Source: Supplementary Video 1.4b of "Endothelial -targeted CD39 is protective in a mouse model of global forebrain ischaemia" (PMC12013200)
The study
The authors made anti-VCAM-CD39, an enzyme (CD39) that breaks down extracellular ATP, fused to an antibody fragment against VCAM-1, an adhesion molecule on activated endothelium. They test it in mice after carotid artery ligation, and examine its binding in cultured cells and in living vessels.

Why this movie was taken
It belongs to the in vivo binding test. Mesenteric veins of terminally anaesthetised male Cx3cr1-gfp/+ mice (GFP in monocytes) were imaged by intravital confocal microscopy. Antibodies to CD31 (endothelium, BV421) and VCAM-1 (Alexa Fluor 647), and the construct (Alexa Fluor 546), were injected by tail vein. A 405 nm laser was used to injure the vein wall; images were taken before and 5 min after injury. A label in the first frame reads "After anti-VCAM-CD39 AF546 injection". The key matching display colours to labels is not available, nor is it certain whether this file is before or after injury. The 29 frames may be depth steps (the supplement links the file to a Z-projection) rather than time. Single panel; scale and timing not given.

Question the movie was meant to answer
Where is the labelled construct found relative to the vessel wall and the other labelled components?

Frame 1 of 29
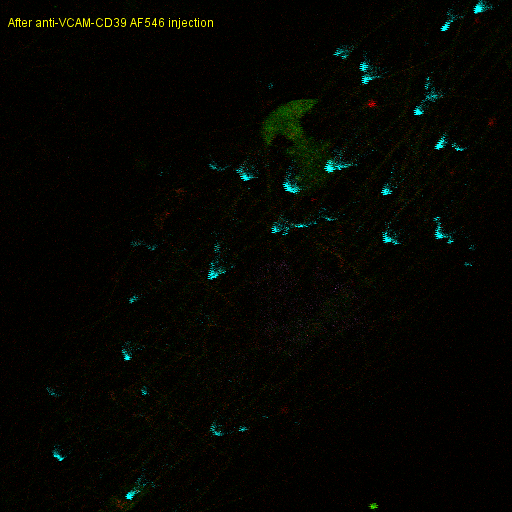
A mesenteric vein carries blood from the gut inside a one-cell-thick endothelium, with fibrous connective tissue and resident immune cells outside it. CD31 marks the endothelial cells, especially at their junctions. VCAM-1 rises when endothelium is activated and holds rolling leukocytes, including the monocytes that carry GFP in these mice. Injured cells spill ATP, a pro-inflammatory signal that CD39 degrades to AMP; anchoring CD39 to VCAM-1 should concentrate that activity on activated endothelium. The test is whether the injected construct collects there.

In this frame no component forms a continuous endothelial sheet or a junctional network. Instead, fine fibres, probably perivascular connective tissue, run obliquely among scattered, compact, V-shaped or comet-like patches, so this plane probably lies in or just grazes the outer wall. The patches could be cells or pieces of labelled wall; their serrated edges suggest tissue motion or scan misalignment, so their shape is weak evidence of identity. A much larger, smooth, crescent-shaped body with unlabelled hollows could be a perivascular macrophage, but it could also be other tissue. A faint, diffuse patch near the centre may be the first trace of another layer. Without a channel key, neither construct binding nor injury can be established here.

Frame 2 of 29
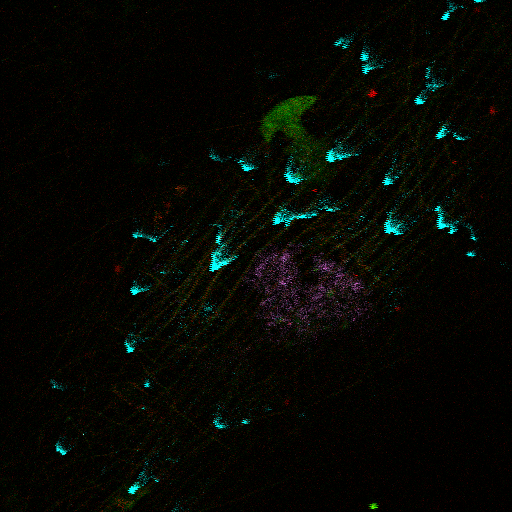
The imaged plane probably now cuts further into the vein's curved wall. The faint central trace has become a bounded, mottled oval with a dark cleft, and the obliquely running fibres are clearer around it. A focal plane grazing the crest of a tube would produce such an island, which should widen with depth. If these are time points instead, label accumulating on the wall could look similar. The oval's marker is unknown, and without cell outlines it cannot yet be called endothelium, VCAM-1 or bound construct.

The fibres carry a mixed signal, so they may be autofluorescent collagen or elastin rather than specifically labelled. The compact patches keep their arrangement while shifting together, more in the upper field than the lower, so the tissue has probably moved or deformed; this is not evidence of cells crawling. Several have extended or filled out, which a depth change would also explain. The crescent-shaped body keeps its form, with no sign of migration.

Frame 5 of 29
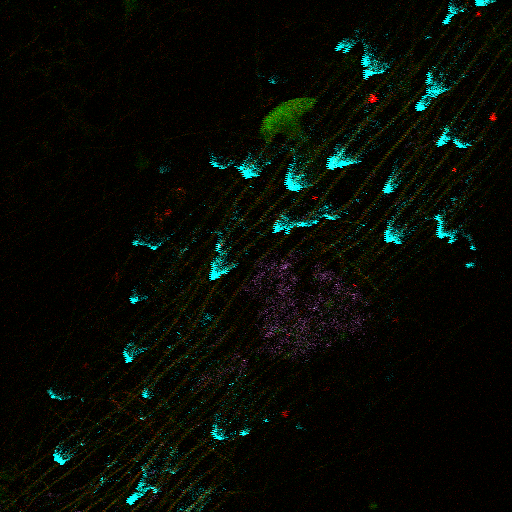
The imaging plane is probably reaching the vein's elastic layer, because long fibres now resolve as a dense, near-parallel band along the vessel. In laser-injury studies of mouse mesenteric veins, autofluorescent elastin fibres of the internal elastic membrane lie in the same optical section as the endothelium (PMC8913794). If these are the same fibres, the endothelium is close to this plane, and the compact patches that sharpen with them may belong to it rather than to the outer coat. The crescent-shaped body, a possible macrophage, loses its lower extension while its upper part stays in place, and a small spot of similar signal far from it almost vanishes. Those fit structures lying outside the wall better than a cell retracting, though retraction is not excluded.

The mottled oval dims to less than a third in frame 3 and then recovers step by step, as the whole tissue first continues and then reverses its earlier displacement. Breathing or gut movement has probably carried the plane briefly inward at frame 2 and back again, so this is not label leaving the oval. The oval keeps its outline and has not widened as I predicted for a grazed crest, and a fainter similar patch appears beside it along the fibres.

The compact patches mostly have a sharp edge at one end and a diffuse tail along the fibres. This shared polarity suggests alignment with the vein, but does not identify them as endothelium, leukocytes or bound construct.

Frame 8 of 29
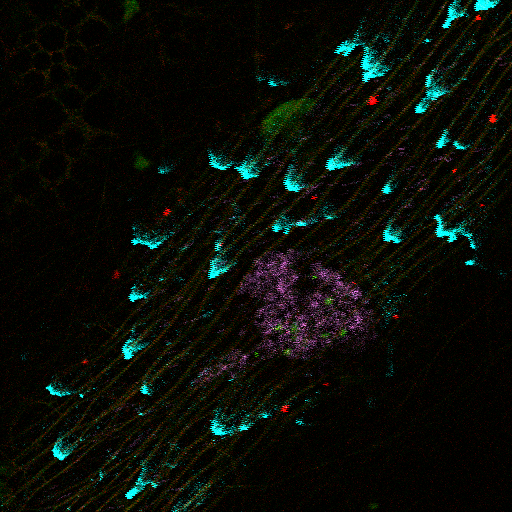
The vein's elastic fibres bend as they pass the mottled oval, bowing around its edge while those farther away stay straight. The wall therefore seems locally displaced or damaged there, as a laser lesion plugged by platelets would do, although no uninjured view of this vein is available to prove it. The oval brightens step by step within an almost fixed outline and has an extension along the vein, which weakens my idea of a grazed vessel crest and favours a local deposit in or on the wall.

Small puncta sharing the crescent's signal also become distinct within the oval; they could be small parts of monocytes, cell fragments or autofluorescent debris. In such lesions, damaged tissue can itself fluoresce (PMC8913794), so the puncta are not necessarily cells.

The plane is probably going deeper, because mesenteric fat comes into focus beside the vein: large unlabelled adipocytes, packed into a honeycomb by thin, faintly signalling borders. Two rounded bodies near the fat brighten while the crescent-shaped one fades, as expected if they lie at different depths.

Fine, broken streaks sharing the oval's signal appear between the fibres, partly crossing their direction. They do not outline endothelial cells, and may be the first trace of the blood beneath the wall.

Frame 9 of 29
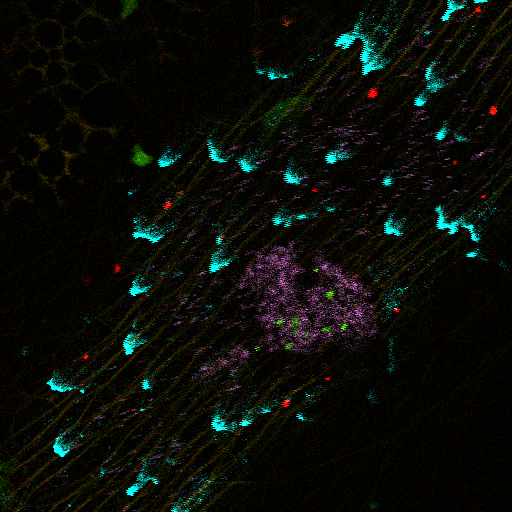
The imaging plane is probably passing through the thin wall into the blood just beneath it. The streaks that were sparse one frame ago now fill much of the fibre band, most densely where the long fibres are fading, and they lie in new places rather than building on the earlier ones. A muscle or junctional layer would keep its pattern, as the compact patches do, so the streaks are more likely small labelled blood components, such as platelets, caught as they pass. Platelets carry CD31, which has been imaged in laser-induced thrombi of mouse mesenteric veins (PMC8431756), but the label here is not known. Their shallow angle to the fibres would come from scanning moving particles line by line, and need not be their true path.

The crescent-shaped body dims sharply while the adipocyte borders and a rounded cell near the fat brighten, and the tissue shifts at the same time. A movement that carried the plane inward explains all of these together better than new label binding.

The mottled oval and its puncta keep their arrangement while blood passes around them, so the oval is fixed to the wall. It shares the streaks' signal, as expected if it is a clot built from the same platelets, but without a key this signal cannot be called VCAM-1, CD31 or bound construct.

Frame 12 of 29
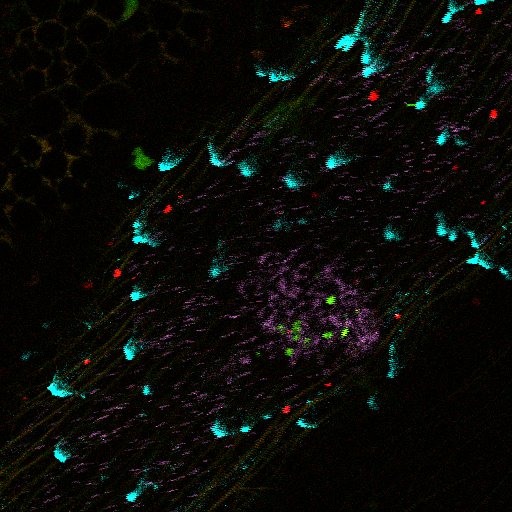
The imaging plane now cuts into the vein's lumen, where flowing blood shows. The elastic fibres fade over the middle of the vessel but persist along both flanks, as expected when a section passes below the crest of a tube. The fine streaks spread across the interior and occupy new positions in every frame, so they are probably blood components smeared by scanning; labelled platelets remain a good candidate. Brief, bright dashes, each seen in a single frame at a different site, are probably circulating cells, perhaps GFP monocytes.

The mottled oval, sharing the streaks' signal, dims and breaks into a coarser meshwork with blood streaks crossing its surroundings. Its puncta stay put and keep brightening while the oval dims, so they probably sit deeper in it, toward its blood-facing side. A platelet-rich clot with attached monocytes or fragments becomes more plausible, though laser injury is unproven. Several compact patches fade mid-vessel in step with the fibres while one strengthens at the flank, so they lie on the same curved wall layer; whether they are bound construct remains unknown.

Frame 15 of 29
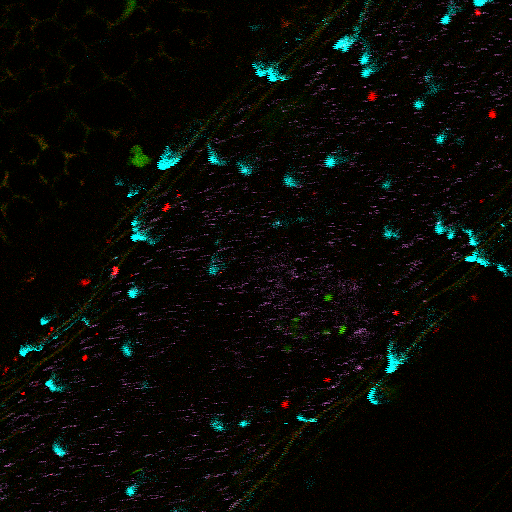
The imaging plane is probably sinking deeper into the vein's lumen, where blood moves faster than near the wall. The mid-lumen streaks become shorter and tilt less, from about 15 degrees to about 3 degrees from the scan lines, as expected if faster particles cross fewer lines. Bright dashes again appear in single frames, probably circulating cells sharing the puncta's signal; one has a mixed signal.

The mottled oval holds for one frame, then fades unevenly, while its puncta fade later, in place. A clot on the near wall would end this way as the plane passes beneath it, with its puncta on the luminal side; dissolution in time is less likely, since the flanks change too. The puncta could be arrested GFP monocytes.

The elastic layer narrows into two bands, the wall cut edge-on. Compact patches sharpen on and beside these bands, while the mid-vessel ones shrink without moving, as out-of-focus signal from the roof would. The mid-vessel patches were sharpest when the fibres were, so the patches as a group sit in the wall at about the endothelial level. Their exact side of the elastic layer is not resolved, so this alone does not make them construct bound to endothelial VCAM-1.

Small round bodies with a different signal remain bright mid-vessel after the patches there have faded. They therefore probably project farther into the lumen, as cells or clumps attached to its lining would.

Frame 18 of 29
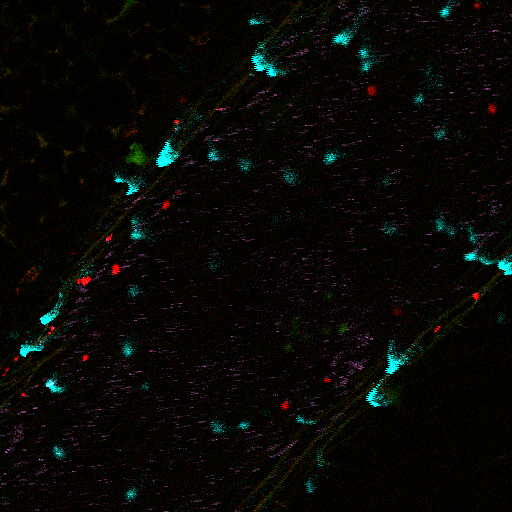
The imaging plane continues toward the vein's wider levels: the elastic bands move apart by roughly a tenth and blood streaks fill the widening space between them. Compact patches above the lumen fade in place, while others strengthen along the bands as each new level of the curved wall is reached. That fits a scattered set of patches spread through one wall layer, not label left in the outer tissue alone.

A separate set of small, round bodies holds position while blood streams past, so they are attached rather than circulating. On one flank, a body farther into the lumen dims as others brighten at the band, as expected for objects on the curved inner wall. They could be adherent leukocytes, platelets or clusters of bound label; the missing key leaves construct binding open.

The mottled deposit nearly disappears from mid-vessel in the last frame, when the tissue shifts and the patches dim as well, so part of that drop is probably a change of depth. It lingers beside the same flank, which favours material lining the curved wall over a clot reaching deep into the lumen. Its puncta, possible monocytes, fade with it.

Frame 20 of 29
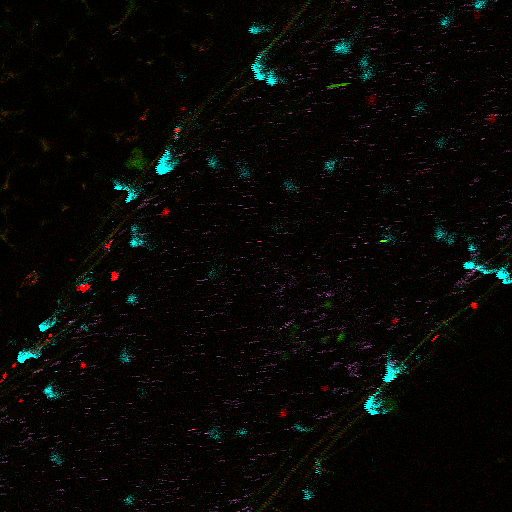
The blood keeps carrying individual cells through the vein while the wall around it barely changes. Two thin dashes, absent one frame earlier, appear together in the lumen with the same signal as the immobile puncta; they are probably fast-moving cells smeared by scanning. If that signal is GFP, they would be circulating monocytes, and the puncta arrested cells or fragments.

The wall bands still separate slightly, by about 5% over these two steps, so the vein is probably being cut near, but not at, its widest level. Some luminal patches and small round bodies fade further, while those at the flanks persist.

The mottled material and its puncta partly return after their sudden dimming, as the tissue shifts back. The plane has probably moved slightly toward the near wall again, so the changing clumps are mostly out-of-focus signal from the deposit above, mixed with passing blood, rather than new clot.

At the outer edge of the far wall, one compact patch cups a dim round body with the puncta's signal, perhaps a perivascular macrophage. This contact lies at the outer side of the elastic layer, so it does not show construct bound to the blood-facing endothelium.

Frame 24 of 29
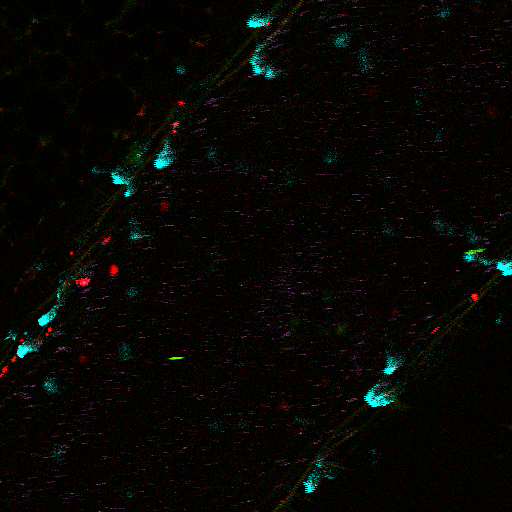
The imaging plane is probably leaving the vein's near wall farther behind, so that the lumen now contains mostly flowing blood. The mottled clumps largely disperse after one further frame, while the puncta within them dim in place. Out-of-focus signal from a deposit on the near wall fits better than loose platelets hanging deep in the lumen, though the clumps' quicker loss allows some shedding. Mid-vessel compact patches and round bodies also fade without moving, whereas those along both flanks persist or strengthen. Most labelled structures that stay in place therefore lie along the vein's wall.

Single-frame dashes still mark fast cells, probably monocytes if their signal is GFP. One carries a mixed signal, perhaps a labelled or autofluorescent leukocyte. Another overlaps a wall patch in this frame only, which is too brief to show adhesion.

New faint patches appear beyond the far wall's present band. The wall still bows outward below this level, so they may be out-of-focus signal from deeper wall rather than label outside the vessel. The patch cupping the perivascular round body now partly covers it, which also fits structures at slightly different depths.

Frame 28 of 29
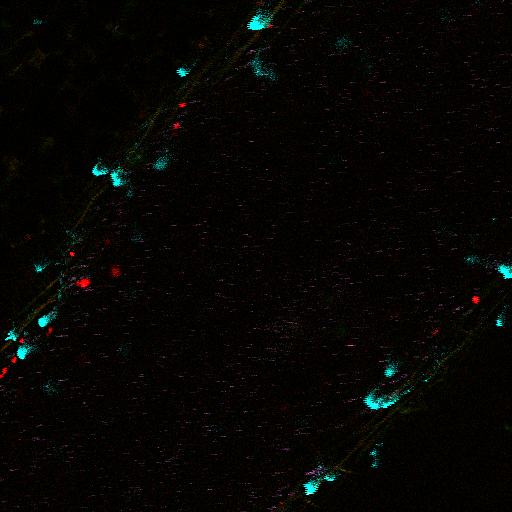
The vein's wall is being cut at a still wider level, so structures on its curved near side drop out while more lateral ones sharpen. Patches inside both flanks dim in place as neighbours farther out strengthen, in small steps that are largest at the first and last frames, and one patch lengthens along the wall. The patches that were faint beyond the band are now close to it, so they probably sit on deeper wall. This keeps the patches compatible with an endothelial position, without showing what they are.

Blood near the wall briefly leaves steeper, denser streaks before they thin again, consistent with slower flow there. The cell overlapping a wall patch is gone one frame later, so it shows no lasting contact. Several small round bodies at the flanks stay put, so they are probably attached. The label remains patchy along the wall, without a continuous endothelial outline; whether it is construct, CD31 or VCAM-1 remains open.

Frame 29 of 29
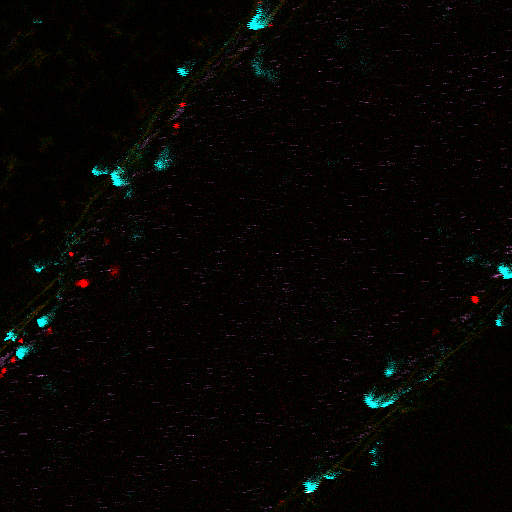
The blood just inside both walls is probably flowing slowly, while blood in mid-lumen streams past faster. Near the wall, its streaks tilt by roughly 10 to 20 degrees from the scan lines, and a few run almost parallel to the vein, whereas mid-lumen they remain flat dashes within a degree or two. A slow platelet or other labelled blood component crosses several scan lines, so its trace lies closer to its true path. A thin stretch of labelled endothelium could look similar where the streaks are steepest, but they are broken and several were absent one frame earlier, so flow or brief margination fits better.

The small round bodies inside the wall hold their places beside this moving blood, which strengthens the case that they are attached, possibly as arrested leukocytes, platelets or clumps of bound label. The compact patches change only slightly, as expected from a small depth step.

The series ends with two kinds of fixed, discrete structure along the wall and a separate signal in the flowing blood. Without the channel key, this movie alone does not show which is anti-VCAM-CD39, or whether the construct binds VCAM-1-bearing endothelium.

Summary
The vein carries blood inside a thin endothelium on a sheet of elastic fibres, bordered by fat. Activated endothelium displays VCAM-1, which can hold leukocytes and should anchor the construct. The series steps inward through this tube, with small depth jumps probably from breathing, so most changes reflect depth rather than response; no time scale is given.

Frames 1–8 pass from tissue outside the wall, including a large body that may be a macrophage, to the elastic fibres. In other mouse mesenteric veins these lie in the same optical section as the endothelium (PMC8913794). The fibres bow around a mottled oval with embedded puncta (frame 8), which peaks around frames 8–11 and fades by frame 24: probably a platelet clot on the near wall. From frame 9 streaks, probably labelled platelets, stream beneath the wall, and single-frame dashes mark fast cells (frame 20). The fibres part into two bands that move outward to frame 29. Compact patches follow them from crest to flank, so they belong to the wall; small round bodies come into focus about three steps deeper, so most sit on its blood-facing side.

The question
The movie answers this only partly: it places the labelled structures but does not name them. Compact patches lie in the wall at the fibres' level, round bodies just inside it, and a third signal fills the deposit (frame 8) and flowing blood (frames 9–29). The round bodies are the best candidate for the construct: their separate signal is absent from the paper's companion movie, which shows similar fibres, patches, deposit and flowing signal. That movie's treatment is not given, and its display settings could differ, so this is a lead, not proof. Construct on VCAM-1 should coincide with the VCAM-1 signal; I see no consistent overlap between the separately displayed signals, though merging could hide it. No continuous CD31 outline provides a reference. Both movies contain a deposit, so they do not supply an uninjured view, and injury-induced binding cannot be judged.

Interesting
First, about two-thirds of the compact patches share a polarity, with a sharp edge at one end and a diffuse tail along the vein. If the images were scanned in the usual line order, the streaks' tilt would make the sharp ends downstream. Arterial endothelial cells concentrate some membrane proteins at their downstream end (PMC11213468), so these patches might mark one end of each cell. Confidence is low to moderate. Single-channel imaging with a junction marker, in veins of known flow direction, would test it.

Second, the elastic fibres bend around the deposit, whose puncta brighten toward its blood-facing side (frames 8–12). It may be a platelet clot plugging a laser lesion, with monocytes or fragments attached. I am moderately confident of a wall lesion with a clot, less so of its cells or cause. Platelet and fibrin labels, imaged before and after injury, would test it.

Third, small round bodies cluster along one flank (frames 15–29) while blood passes. They may be clumps of bound construct, arrested leukocytes or platelets at a locally adhesive stretch. Attachment is likely; identity and clustering are uncertain. Fixed-depth time-lapse with leukocyte and platelet markers, comparing the construct with a non-targeted version and with VCAM-1 blockade, would distinguish these.

